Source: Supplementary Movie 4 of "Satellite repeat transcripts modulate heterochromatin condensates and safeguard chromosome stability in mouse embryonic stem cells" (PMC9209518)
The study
The authors ask whether RNA transcribed from MSR DNA affects the physical properties and organisation of chromocenters, the nuclear clusters of constitutive heterochromatin. They lower MSR RNA with gapmer oligos and compare with control gapmers.

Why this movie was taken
It is a FRAP (fluorescence recovery after photobleaching) recording of a live E14 mouse embryonic stem cell. Doxycycline induces TALE-MSR-mClover (green), a fluorescent DNA-binding protein that targets MSR DNA and so marks chromocenters. The movie legend says the cell received the control GFP gapmer, which does not recognise mClover. One chromocenter is bleached with a 488 nm laser; the methods say the first ten frames precede the bleach. Spinning disk confocal, one image per second, 310 frames (about 310 s). Single panel, no printed clock; scale bar 2 µm. The bleached chromocenter is not marked in the frames supplied.

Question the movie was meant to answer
How does the green signal at the bleached chromocenter, and at the unbleached ones, behave over time?

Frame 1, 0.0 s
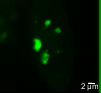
In this mouse embryonic stem cell nucleus, major satellite repeats from several chromosomes gather into chromocenters, compact clusters of pericentromeric heterochromatin. TALE-MSR-mClover binds the repeat DNA itself, so its signal reports where MSR DNA is and how much probe sits on it. From other work, chromocenters are rich in H3K9me3 and HP1 proteins, and most MSR transcripts stay associated with chromatin in mouse ES cells (PMC5538826). Because the control gapmer does not target MSR RNA, this cell should show the baseline behaviour.

The bleach will destroy mClover fluorescence at one chromocenter without removing the DNA. Signal can return only if unbleached probe arrives from the nucleoplasm or other chromocenters and replaces bleached probe, or if labelled chromatin moves into the bleached area. Recovery therefore reports probe exchange and mobility, and only indirectly the state of the heterochromatin.

The cell is now in its pre-bleach state. Four chromocenters hold clear probe signal: two compact ones about 2 µm across and two larger, elongated ones, probably merged clusters. The brightest looks evenly filled, though its display is saturated in the middle; its neighbour is uneven, suggesting subdomains of differing repeat density. The nucleoplasm is dim but covers most of the nucleus, so its summed signal is more than half of that in the clusters. Part of it may be background, but it could be a sizeable reservoir of free or loosely bound probe. Two faint spots are probably small or out-of-focus chromocenters.

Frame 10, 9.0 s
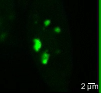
The chromocenters hold steady through the last pre-bleach second: all four keep their probe signal, outlines and arrangement, and none has been bleached yet. Stable signal does not mean that each TALE-MSR-mClover molecule stays put, because binding and release could balance without changing the total; the bleach is needed to separate the two. The nucleoplasmic signal is also steady, which suggests that imaging bleaches little in this nucleus over 9 s, although saturation of the brightest cluster could hide a small loss. Signal in the adjacent cell already fades by about 5%, so a little bleaching or focus drift is possible.

The elongated, uneven chromocenter shows a brighter end from about 4 s onward. This is probably not new binding: the fainter compact chromocenter brightens as well and fine grain appears across the whole image at about the same moment, as expected when heavily compressed opening frames give way to sharper ones. The nucleoplasmic haze that outlines the nucleus, present from the start, may include an unbound or weakly bound probe pool that could supply exchange after the bleach.

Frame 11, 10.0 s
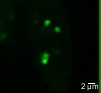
The bleach has struck the brightest, elongated chromocenter: within one frame its TALE-MSR-mClover signal falls to the level of the nucleoplasm right around it. The MSR DNA and most of the bound probe are presumably still there, with their fluorophores destroyed. Movement out of focus is unlikely, because the other three chromocenters keep their positions and the loss comes exactly when the bleach is due.

The two compact chromocenters keep their signal. The uneven neighbour, only a micron or two away, loses about 5% overall and about 40% at its nearest, thin tip, partly because the glare of the bleached cluster has gone, but probably also because the bleach reached it. The nucleoplasm level with the bleached cluster dims by about 30% relative to the far end of the nucleus, several microns out, so mobile or loosely held probe was bleached too. The cluster itself does not refill within the frame, which suggests that most of its lost signal came from bound probe. Since this cluster held a large share of the visible probe, even free exchange could not restore its original brightness.

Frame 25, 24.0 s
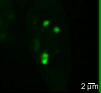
The bleached chromocenter is regaining TALE-MSR-mClover. The nucleoplasm around it recovers first, within about 6 s, as mobile unbleached probe spreads in. The patch itself rises above that nucleoplasm about 2–3 s after the bleach, and by 14 s a dim, elongated shape marks its former place, at about a tenth of its displayed pre-bleach signal. This supports the earlier inference that the MSR DNA stayed in place. Unbleached probe is probably arriving through the nucleoplasm and binding repeats as bleached molecules leave. The patch brightens along its whole length, with no clear front from the nearest cluster, so invasion by labelled chromatin is unlikely. Fluorophores reverting from a dark state could add a little.

Because the local nucleoplasm refills in seconds while the chromocenter is still far dimmer than its neighbours, slow release of bleached probe from DNA probably limits the recovery more than transport does.

The bright neighbour and the farther compact chromocenter keep their signal, while the nearer compact one dims slightly. Fainter spots fade, but so does a spot in the adjacent cell, which cannot donate probe here; imaging bleaching or focus drift may therefore contribute.

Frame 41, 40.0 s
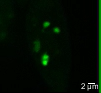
The bleached chromocenter keeps exchanging its TALE-MSR-mClover: 30 s after the bleach its signal is still climbing, in small gradual steps with no plateau, and its elongated outline is clearer. The whole patch brightens together, without a front on the side of its bright neighbour, which continues to favour supply through the nucleoplasm over spread of labelled chromatin. All the chromocenters shift slightly together, so their arrangement holds and MSR DNA clusters are not visibly mixing.

The pace fits a scaffold of repeats that stays put while probe turns over on it. Each bleached molecule probably has to let go before a fluorescent one can take its site, and released dark molecules can rebind, which would slow and limit the recovery.

The two compact chromocenters dim modestly, while the large uneven one changes little, though its display may be near saturation. They may be donating probe, but the neighbouring cell's faint signal also weakens slightly, so imaging bleaching could explain part or all of this loss.

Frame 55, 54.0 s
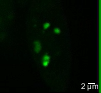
The bleached chromocenter is still swapping dark TALE-MSR-mClover for fluorescent probe: its signal grows by more than a quarter over these 14 s, to about 26% of its displayed pre-bleach level. The rate eases only gradually, from roughly 11 units per 10 s at 24 s to about 7 now, as expected when each bleached molecule that leaves makes fewer sites available for visible replacement. With no plateau, an immobile fraction cannot yet be judged. The elongated patch keeps its slightly curved outline, so the underlying repeat DNA is probably holding its shape while its bound probe changes.

The large uneven chromocenter now dims modestly, mainly in its less bright lobe, while the compact pair changes little. It could be losing probe to the shared nucleoplasmic pool, but imaging bleaching or a small focus change could also contribute. The chromocenters drift together by a fraction of a micron and remain separate, consistent with whole-nucleus movement rather than mixing of heterochromatin.

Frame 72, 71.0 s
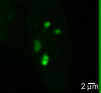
The bleached chromocenter keeps gaining fluorescent TALE-MSR-mClover: about a minute after the bleach its signal has risen by a further sixth in 17 s, to roughly 30% of its displayed pre-bleach level. The climb is slower than in the first half minute but is well above frame-to-frame flicker, so gain and loss are not yet in balance. A shrinking share of dark molecules left to replace would slow it in this way, and so would a shrinking supply of fluorescent probe. The curved outline of its repeat DNA persists.

The compact chromocenter farthest from the bleached one dims gradually, by about a fifth, and flattens, while its compact partner and the large uneven cluster change much less. A shared probe pool should draw on all of them more evenly, so this chromocenter is probably also tilting or leaving focus. It shifts a few tenths of a micron against the drift of the other three, so the nucleus is not moving as a perfectly rigid body; slight rotation or local chromatin motion could explain this. No clusters merge.

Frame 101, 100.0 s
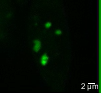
The bleached chromocenter is still exchanging TALE-MSR-mClover: 90 s after the bleach its signal is about a quarter higher than at 60 s, near 40% of its displayed pre-bleach level. It now matches the brightness of the fainter compact chromocenter and is no longer clearly the dimmest of the four. The rise keeps slowing without a plateau, as expected from continued release of dark probe over tens of seconds to minutes. The nucleoplasm has dimmed by nearly a fifth since just after the bleach, so the shared pool is probably supplying much of the returning probe; imaging bleaching could add to that loss. The patch keeps the notch on one side that its outline had before the bleach.

The bright lobe of the large uneven cluster dims modestly, so its two lobes look more alike, while the compact pair changes little. Probe loss to the shared pool, imaging bleaching or a small tilt could each contribute.

The compact pair and the two large clusters shift in opposite directions by a few tenths of a micron, in a pattern that fits a nuclear rotation of about 3°. This supports rotation over independent heterochromatin movement; no clusters merge.

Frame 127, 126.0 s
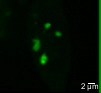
The bleached chromocenter continues to regain TALE-MSR-mClover, now slowly: nearly two minutes after the bleach its signal is about 10% higher than at 90 s, and it has become slightly brighter than the farther compact chromocenter. Its bright neighbour keeps dimming gradually, mainly in the brighter lobe, so the two large clusters draw closer in brightness. Redistribution of fluorescent probe through the nucleoplasm would do this, and the four clusters together lose no signal; imaging bleaching or tilt could still account for part of the neighbour's loss.

The bleached cluster's indentation persists and deepens slightly into a hook, so it is more than a passing fluctuation. Probably the repeat mass is turning or bending slightly within the focal plane.

The compact pair moves toward the two large clusters, the farther one by nearly half a micron, while the large clusters keep their spacing. In-plane rotation alone, favoured earlier, cannot shorten these distances, so nuclear tilt, deformation or local chromatin motion probably contributes. The chromocenters stay separate.

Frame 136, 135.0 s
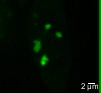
The bleached chromocenter stays in its slow exchange phase, with no gain in TALE-MSR-mClover above flicker over these 9 s. Slow turnover can hardly show in so short a time, so this does not establish a final plateau. Its hooked outline persists, which suggests that the repeat DNA keeps its new orientation or fold.

The bright neighbour changes more in form: its two lobes separate more clearly, with a shallow notch between them, and the lobe farther from the bleached cluster stands out again. That lobe's earlier dimming has not continued, so tilt or focus probably explains part of it, since photobleaching or net probe loss would not readily reverse. The lobes may be merged chromocenters coming into clearer view, but they remain joined and this is not fission.

All four chromocenters shift together by about 0.3 µm, keeping nearly the same spacing. Whole-nucleus movement or stage drift fits this better than independent heterochromatin motion, and the approach of the compact pair has stopped.

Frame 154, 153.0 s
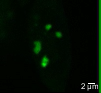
The bleached chromocenter gains TALE-MSR-mClover very slowly: more than two minutes after the bleach, its signal rises by only about 4% over these 18 s, to some 45% of its displayed pre-bleach level. Slow arrival of fluorescent probe and gradual loss by imaging bleaching could nearly cancel, so this near-level signal still does not measure an immobile fraction. Its hooked outline persists, though the notch varies in depth, suggesting that the repeat mass keeps its shape while its edge sits near the resolution limit.

The bright neighbour dims slightly overall, and the division between its lobes blurs and then returns. The clearer separation noted earlier was therefore probably a shift in focus or local repeat density, not lasting reorganisation.

Both large chromocenters move together by about 0.4–0.5 µm and keep their spacing. The compact pair moves less, and its two members draw about 0.3 µm closer to each other, mostly between 135 and 145 s, while both lie slightly farther from the large clusters. Approach within one pair and separation between pairs cannot come from drift or in-plane rotation; slight nuclear deformation, tilt or local chromatin motion fits better. No clusters merge.

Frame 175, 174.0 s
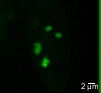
The bleached chromocenter pauses in its recovery: over these 21 s, up to 164 s after the bleach, its TALE-MSR-mClover signal shows no gain beyond 1–2%. It is now at least as bright as either compact chromocenter, but it began as the brightest cluster and remains below half of its displayed pre-bleach level. That shortfall does not show that most of its bound probe is still dark, because the bleach also removed much of the fluorescent probe in this nucleus. The hooked outline of its repeat DNA persists.

The bright neighbour loses signal mainly from its brighter lobe, farther from the bleached cluster, and becomes shorter and rounder. Loss of fluorescent probe to the shared pool or imaging bleaching could lower its signal, but neither readily explains the rounding, so the cluster is probably also tilting or its repeats are shifting slightly.

All four chromocenters drift the same way, the bleached one and the nearer compact one by 0.3–0.4 µm, the others by about 0.2 µm. Whole-nucleus drift, perhaps with a slight turn, fits this, and no clusters merge.

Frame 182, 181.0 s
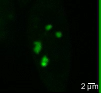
The bleached chromocenter stays in its slow exchange phase: its TALE-MSR-mClover signal gains nothing above flicker in these 7 s, too short a time for slow turnover to show. Its hooked outline persists, so the repeat DNA keeps its fold while any remaining dark probe is replaced slowly.

The bright neighbour narrows over several seconds, and its signal gathers again in the lobe farther from the bleached cluster, with the division between lobes returning. Because this lobe regains contrast so soon after fading, and the rounding noted at 174 s has partly reversed, that change was probably tilt, focus or a small shift of repeats, not just probe loss to the shared pool. Fresh binding confined to one lobe is less likely, since the other chromocenters do not brighten.

All four chromocenters move the same way by about 0.2–0.4 µm and remain separate, which fits whole-nucleus or stage drift. The bright cluster also shifts slightly sideways, consistent with a small local turn.

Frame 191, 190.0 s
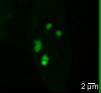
The bleached chromocenter remains in its slow exchange phase: three minutes after the bleach, its TALE-MSR-mClover signal shows no gain above flicker over these 9 s. Any dark probe still bound is being replaced too slowly to show here. The repeat DNA keeps its hooked outline, with a slightly sharper notch that is within its earlier variation.

The bright neighbour keeps its probe concentrated in the lobe farther from the bleached cluster. The division between its lobes softens and then sharpens again within a few seconds, without overall brightening. Such quick reversals suggest small changes in focus or repeat position within a lasting two-part cluster, rather than probe binding and release.

All four chromocenters move together by about 0.3–0.4 µm with their spacing nearly unchanged, and the faint spot in the adjacent cell shifts by a similar amount, partly in the same direction. Stage drift or movement of the whole colony therefore probably explains most of this displacement, more than motion of heterochromatin within the nucleus.

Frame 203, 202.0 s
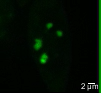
The bleached chromocenter gains no TALE-MSR-mClover over these 12 s; 192 s after the bleach its signal dips by about 3%. The compact pair and the neighbour dim by about the same amount, so a small focus change or imaging bleaching explains the dip more readily than net probe release. The neighbour's brighter lobe loses most of its signal, but it has faded and returned before, so its convergence with the bleached cluster does not measure exchange. The hooked repeat mass remains.

The nucleus appears to turn gradually. The two large chromocenters move about 0.5 µm while the compact pair moves about 0.2 µm, and the lines joining the clusters swing the same way by roughly 2–4°. The long axes of both large clusters tilt in that direction too, which favours a turn of the whole nucleus over independent heterochromatin motion. They tilt somewhat farther than the lines, however, the bleached cluster looks shorter, and the large clusters come 0.1–0.2 µm closer to the compact pair, so tilt or deformation probably accompanies the turn. No chromocenters merge.

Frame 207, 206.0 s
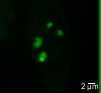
The nucleus turns again by about 2–3° over these 4 s, carrying its chromocenters with it. The bleached cluster and its bright neighbour move about 0.5 µm while the compact pair moves about 0.2 µm, and most of the lines joining the two groups swing the same way by roughly 2–4°. The turn is not purely in-plane: both large clusters come about 0.2 µm closer to the nearer compact chromocenter, and their own long axes swing by about 5°, more than the arrangement as a whole. The nucleus is therefore probably tilting or deforming as it turns, or the large clusters are rotating slightly on their own. The faint spot in the adjacent cell shifts less than the large clusters, so stage drift alone cannot explain their movement. Cytoskeletal pulling on the nucleus is one possible cause, but nothing here shows it.

The bleached chromocenter shows no TALE-MSR-mClover gain above flicker, and its hooked repeat mass looks shorter but stays in one piece. The neighbour's lobe division fades and partly returns within seconds, too fast and too reversible for probe turnover. The clusters remain separate.

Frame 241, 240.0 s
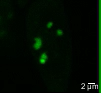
The bleached chromocenter is gaining TALE-MSR-mClover again: between 206 and 240 s its signal rises by about 8%, to nearly half of its displayed pre-bleach level. The compact pair dims by several percent meanwhile, so the bleached cluster is now clearly brighter than either of them. Opposite changes within one nucleus fit continued redistribution of fluorescent probe through the shared pool better than imaging bleaching, which would lower all clusters; a small tilt could contribute. Some probe therefore still turns over nearly four minutes after the bleach.

The nucleus has probably deformed or tilted slightly. From about 206 s, the bright neighbour moves away from the compact pair by 0.3–0.4 µm and from the bleached cluster by about 0.2 µm, while the compact pair comes slightly closer together. In-plane rotation or stage drift would not change these distances, and the approach seen at 202 s is reversed. The hooked repeat mass looks slightly longer and the neighbour's lobes separate more clearly, but both variations have come and gone before, and no clusters split or merge.

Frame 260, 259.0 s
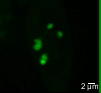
The bleached chromocenter keeps gaining TALE-MSR-mClover slowly: 249 s after the bleach its signal is about 4% higher than at 240 s of the recording, and its summed signal now equals that of its bright neighbour. Its upper hook stands out slightly more from about 250 s, within its earlier variation, so the repeat mass keeps its fold while the last exchangeable dark probe is replaced.

The neighbour's brighter lobe dims by a few percent and its division blurs, then partly returns by the end. The compact pair holds nearly steady. Faint spots in the adjacent cell, which cannot exchange probe with this nucleus, fade, but because the compact pair does not follow, that fading probably reflects focus in that cell rather than imaging bleaching shared by both.

All four chromocenters move the same way by about 0.3–0.45 µm with almost unchanged spacing, which fits drift of the stage or whole nucleus. The wider spacing reached by 240 s largely persists, so that slight deformation or tilt was not momentary flicker, and the heterochromatin clusters remain separate.

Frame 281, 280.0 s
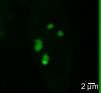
The nucleus turns by about 2–4° within the focal plane and carries its chromocenters with it. The bright neighbour swings sideways by about 0.45 µm, with a noticeable step between 262 and 266 s, while the bleached cluster and the compact pair move only 0–0.2 µm. Relative to one another, all four circle the same way. The neighbour's long axis tilts in that direction too, and spacings change by no more than about 0.1 µm. Heterochromatin clusters moving independently would not readily keep this geometry, so the repeats probably ride passively on a turning nucleus.

The bleached chromocenter gains only 2–3% more TALE-MSR-mClover by 270 s after the bleach, so its recovery is levelling off, and its hooked repeat mass persists. The compact pair is also nearly steady, with no clear sign of further probe loss, while the neighbour dims by about 3%. Its lobe division sharpens and softens as before. No clusters merge or split.

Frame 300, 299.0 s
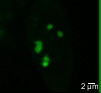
The nucleus probably tilts or deforms slightly, because the bright neighbour moves 0.2–0.3 µm farther from the compact pair and about 0.1 µm from the bleached chromocenter, while the bleached one hardly changes its distance from the pair. The lines joining the two groups swing by about 2°, but those within each group barely turn, so this is not the nearly rigid in-plane turn seen at 280 s. A very faint nuclear spot, probably another chromocenter, becomes a little easier to see, which fits a small change in focal level. In the last 3 s all four shift together by about 0.2–0.3 µm, as expected for whole-nucleus movement.

The bleached chromocenter has levelled off: 289 s after the bleach, its TALE-MSR-mClover signal gains nothing above flicker. Its hook sharpens within its earlier variation, so the repeat mass keeps its fold. The neighbour keeps its two-lobed form, the compact pair is nearly steady, and no clusters merge or split.

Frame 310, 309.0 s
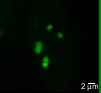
The bleached chromocenter ends the recording close to level: 299 s after the bleach, its TALE-MSR-mClover signal gains about 1% at most. It is clearly brighter than either compact chromocenter and holds as much summed signal as its neighbour, yet it reaches only about half of its displayed pre-bleach level, which saturation makes an upper estimate. About 60% of the visible recovery came in the first minute and the rest over the following minutes. A single exchange process with a half-time near 45 s describes most of the rise, so two distinct probe pools need not be assumed. The bleach also removed a large share of the fluorescent probe: relative to the unbleached clusters, the bleached one has regained at most two thirds to four fifths of its former signal ratio. This fits an earlier study of a similar major-satellite TALE, in which about 20% had not recovered after 7 min (PMC3973286).

The hook looks shallower in the last frame, within its earlier variation. The neighbour keeps two lobes and brightens by about 7%, most in its dimmer lobe, probably through focus. All four chromocenters drift the same way by about 0.2–0.4 µm. The farther compact one moves most and separates from its partner by nearly 0.2 µm, so slight deformation, tilt or local motion probably adds to whole-nucleus drift.

Throughout, clusters stay separate while much of their probe turns over. Whether MSR RNA affects this turnover requires the knockdown comparison.

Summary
In this control mouse ES cell, chromocenters act as stable scaffolds of MSR DNA on which much of the TALE-MSR-mClover turns over within minutes. Four clear clusters keep their probe until 9 s. At 10 s the bleach drops the brightest to nucleoplasmic level, dims the nucleoplasm level with it by about 30%, and probably clips the nearest tip of the neighbour. That nucleoplasm refills within about 6 s, while the chromocenter recovers far more slowly: about 11% of its displayed pre-bleach signal at 24 s, 26% at 54 s, 39% at 100 s and 45% at 153 s. It pauses from about 153 to 206 s, climbs again and levels near 50% from about 280 s. About 60% of the visible gain comes in the first minute. The patch refills along its whole length, so unbleached probe probably arrives through the nucleoplasm and replaces bleached molecules as they release the repeats. The nucleus drifts, turns by a few degrees and probably tilts or deforms slightly, but its visible chromocenters neither merge nor split.

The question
The movie answers this in part. The bleached chromocenter loses nearly all visible signal at 10 s, regains it with a half-time near 45 s, passes the compact pair in brightness by about 175 s and equals its neighbour in summed signal by about 260 s. The unbleached chromocenters persist: from 24 s to the end the compact pair loses about a third of its signal and the two-lobed neighbour about a fifth. The nucleoplasm dims by about a fifth after the bleach. The summed signal of the four clusters does not fall after the bleach, so redistribution of probe through the nucleoplasm probably explains much of this, with some imaging bleaching and focus change. Relative to the unbleached clusters, the bleached one regains at most two thirds to four fifths of its former share; saturation before the bleach makes this an upper estimate, and no exact mobile fraction can be given. The slow, incomplete exchange agrees with an earlier major-satellite TALE, which recovered slowly over 7 min and left about 20% unrecovered (PMC3973286). In the companion movie of a cell given the MSR gapmer, the displayed signal rises faster, with a half-time near 26 s, and more completely. That is one cell each with a saturated display, so it suggests rather than shows an effect of MSR RNA.

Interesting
First, the neighbouring chromocenter keeps two lobes for about five minutes, with a division that blurs and returns. They may be touching clusters whose repeats do not mix. Confidence is moderate, because focus alters the division. Fast 3D super-resolution imaging, or bleaching one lobe, could test this, though probe exchange must be separated from DNA mixing.

Second, the bleached chromocenter refills into a notched outline that was already present before the bleach and deepens slightly into a hook after about 126 s. It could reflect a stable fold or a region poor in repeats. Confidence is moderate that the notch lasts and low for its cause; saturation may have hidden part of it at first. Unsaturated imaging with a second MSR DNA label would separate shape from probe occupancy.

Third, the chromocenters sometimes circle together by 2–4° (190–206 s and 262–280 s), suggesting nuclear rotation, possibly driven by the cytoskeleton. The later turn is nearly rigid; in the earlier one the large clusters' own axes swing farther and spacings shrink, so tilt or deformation probably adds to it. Confidence is moderate for rotation and low for its cause. Tracking a lamina marker in 3D, with and without actin or microtubule inhibitors, would test both.

